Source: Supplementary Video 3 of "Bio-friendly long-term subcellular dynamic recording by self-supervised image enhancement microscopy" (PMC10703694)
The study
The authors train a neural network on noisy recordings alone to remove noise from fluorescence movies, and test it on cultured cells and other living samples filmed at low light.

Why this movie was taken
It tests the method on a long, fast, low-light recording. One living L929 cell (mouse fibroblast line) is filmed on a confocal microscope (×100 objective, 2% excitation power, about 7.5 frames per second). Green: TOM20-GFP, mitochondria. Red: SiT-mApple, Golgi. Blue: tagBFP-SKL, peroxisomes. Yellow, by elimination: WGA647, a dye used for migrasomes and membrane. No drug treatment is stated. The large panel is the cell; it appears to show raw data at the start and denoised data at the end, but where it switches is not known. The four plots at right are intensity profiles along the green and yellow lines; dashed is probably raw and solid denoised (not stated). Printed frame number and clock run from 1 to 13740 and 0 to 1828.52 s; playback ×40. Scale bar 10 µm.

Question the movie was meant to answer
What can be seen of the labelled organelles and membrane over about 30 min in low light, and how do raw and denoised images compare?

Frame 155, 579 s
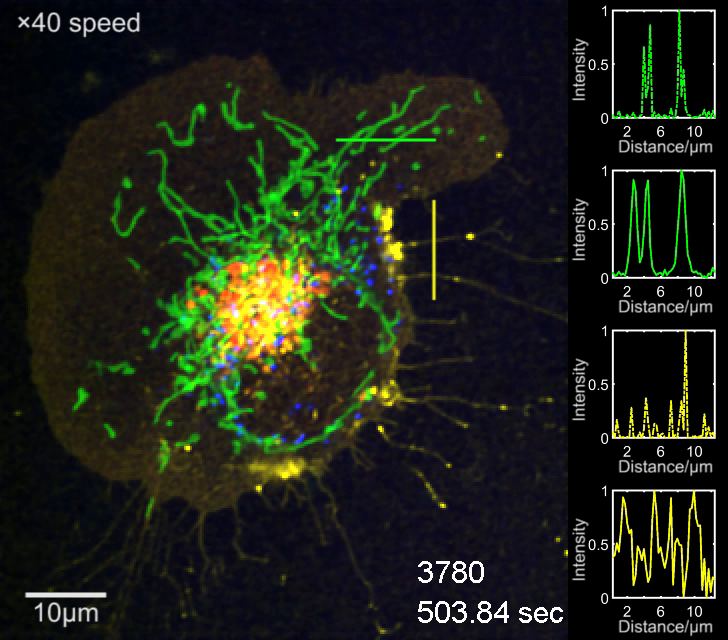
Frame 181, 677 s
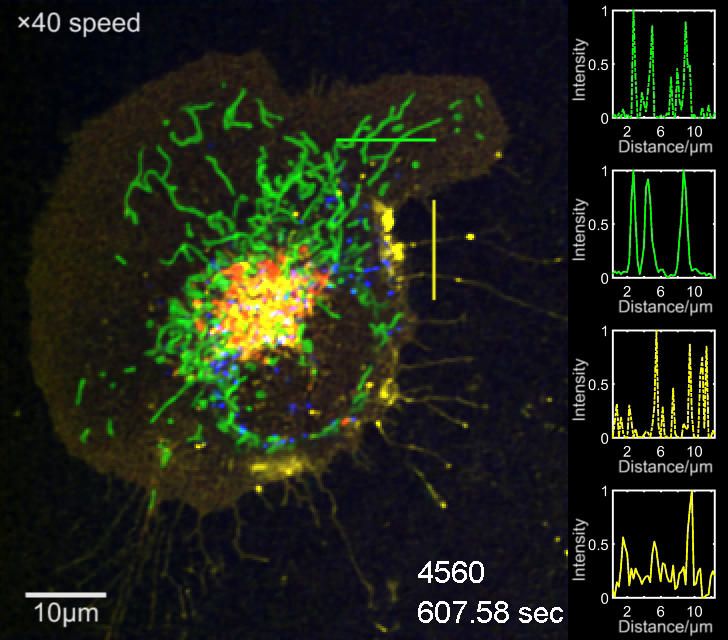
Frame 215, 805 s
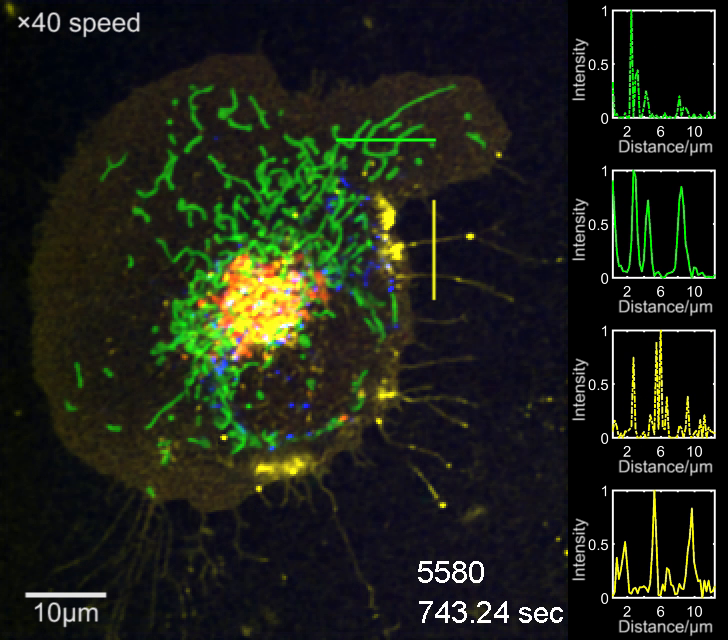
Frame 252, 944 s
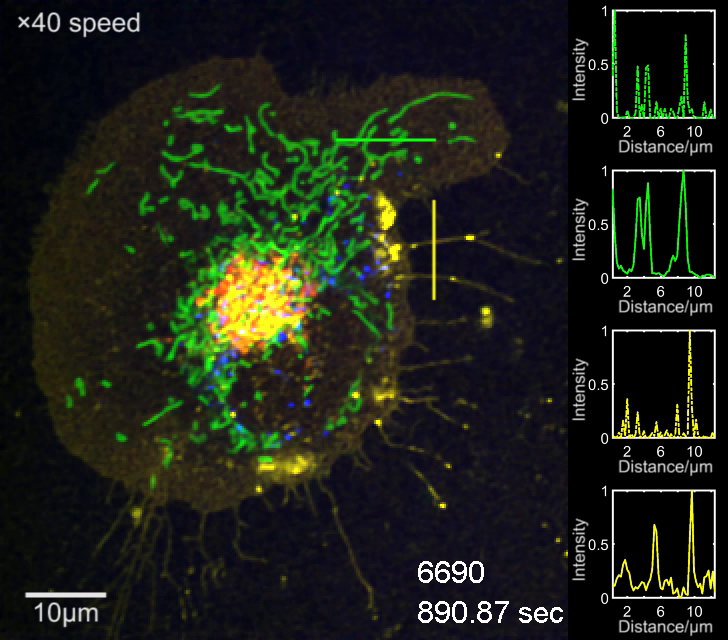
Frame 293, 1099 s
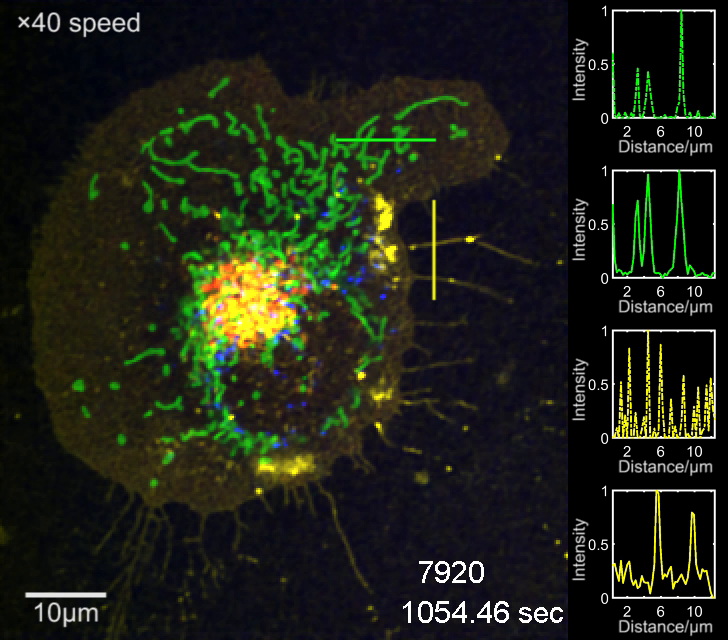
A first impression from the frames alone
The cell's centre shifts as a unit away from the retraction-fibre side while the outline stays put. Seen: the Golgi/WGA core moves a few µm away from the fibre-bearing side (about 2.5-4 µm by my earlier estimate). Two bright, persistent WGA spots beside or over the nuclear region drift in roughly the same direction late in the movie. The outline barely changes, so thin cytoplasm occupies the space left behind. Inference: the nucleus and centrosome-linked organelles may be moving together before the cell edge does, as an internal step of repolarization. The alternatives are rotation, a height change of the central cell body, or relaxation of tension as rear fibres fail. Movement of the centre before the edge would give an order of events for migration in this cell.

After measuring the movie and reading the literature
Cell centre shifts inside a nearly fixed outline
In one mouse fibroblast filmed in one focal plane, the Golgi cluster and the probable nuclear region moved about 1 to 4 micrometres in 23 minutes, away from the cell's fibre-bearing edges, while the outline and the fixed spots around it barely moved; the cause, and whether the cell later migrates that way, are untested.

What could not be tested comes first. There is one cell, one focal plane, no nuclear label, no later filming and no inhibitor, so neither mechanism nor whether migration follows can be judged. The one available comparison went against the proposed order: in a two-hour migration movie, 0 of 2 cells moved the centre inside a fixed outline, and in both the outline had moved further than the core after about 16 min (one cell is cut by the frame).

In this cell the displacement itself is real. Between 440 and 1829 s the Golgi/WGA core moved 2.8-4.2 µm up and left, depending on method. The ring of mitochondria and peroxisomes around the probable nucleus moved about 2.4 µm without a trend in radius; spots over it moved less, about 1.4 µm by median, with wide spread. Bright marginal WGA patches moved inward from the right and lower margins. References outside the cell moved at most 0.4 µm, and the outline overlapped itself at 0.945 with its centroid within about 0.1 µm. Stage drift is excluded.

'As a unit' holds only loosely. A fit to 197 central tracks gives 1.3 µm left and 0.9 µm up, with rotation and areal change indistinguishable from zero, but structures differ in amount and direction, and the patch values depend on method. The raw section also does not show one steady drift: the core rises by 0.5-1.1 µm irregularly, while the right patch moves 0.5 µm toward the fibres.

The best reading is ordinary repositioning or contraction of the cell body inside a pinned outline. Fibres are already present in the first clear frames, so those margins had probably withdrawn earlier (inference). The opposite edge pulls in by about a micrometre and area falls about 5%; no migration follows. 'Centre before edge' is therefore unsupported. Tilt or height change remains possible, since the core becomes more compact and more organelles appear over the disc. Light-stress contraction may contribute; there is no control.

The source text read and Figs 3, 4 and 6 do not report the displacement. Figs 1, 2 and 5 were not opened and Supplementary Figs 1-50 were not supplied. The nearest paper opened, PMC9120458, describes actin-driven movement of the nucleus away from the leading edge in stimulated fibroblasts; PMC7463699 lists cell-body translocation as a normal migration step. What is left as new is one descriptive case, of low interest.

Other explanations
Stage drift: excluded; references move at most about 0.4 µm, in y opposite to the core. 
Denoising artefact: under 3%; movement continues long after the switch, in many objects. The raw section is only partly consistent in direction. 
Height change or tilt as main cause: about 20%. For: one focal plane; core more compact; more organelles over the nuclear disc by eye. Against: ring radius without trend, spots translate. No z-data. 
Rotation as main cause: about 5%; pooled fit includes zero, but the core's bearing from the fitted ring centre changes by about 9°, which goes the other way. 
Light-stress contraction: may contribute within the main explanation, about 25%. For: area -5%, left edge in, patches inward, mitochondria shorter by eye. Against: pooled strain about zero. No control. 
Loss of rear-fibre tension: untested; many fibres persist. 
Early step of a turn: about 10% (a sub-case of the main explanation); not supported by any test available.

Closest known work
Nearest opened: PMC9120458: LPA-stimulated wound-edge NIH3T3 fibroblasts move the nucleus away from the leading edge by dorsal actin cables through Nesprin-2G, measured against the cell centroid. Same: nucleus repositions inside a fibroblast. Differs: stimulated, away from the front; here unstimulated, away from fibre-bearing margins, with the Golgi moving most. 
PMC8043254 (opened): same wound system; nucleus and centrosome relative to cell centroid. 
PMC7463699 (opened): spreading Rat2 fibroblasts; its introduction lists cell-body forward translocation beside protrusion and rear retraction, so the step is known. 
PMC10881163 (abstract opening only): fibroblasts migrate discontinuously with abrupt rear retractions. PMC2947498 (abstract opening only): centrosome reorientation. 
LEFT AS NEW: only the particular description, Golgi and probable nucleus shifting micrometres inside a nearly fixed outline in 1 L929 cell.

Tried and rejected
Local maxima as fixed references: dim points hopped and the printed yellow line was picked up; replaced by regional correlation. A first correlation script failed and was redone. Left-edge correlation was unstable, especially in raw data (up to 2 µm, sign changes); mask rays used instead. Red-minus-green centroid was too sparse. Core position across the raw/denoised switch not compared. Earlier idea of a graded flow (core, then nucleus, then patches) dropped: patch values range from 1.4 to 2.8 µm by method, overlapping the nuclear ring. Other movies were identified by content because folder names did not match the expected video numbers.

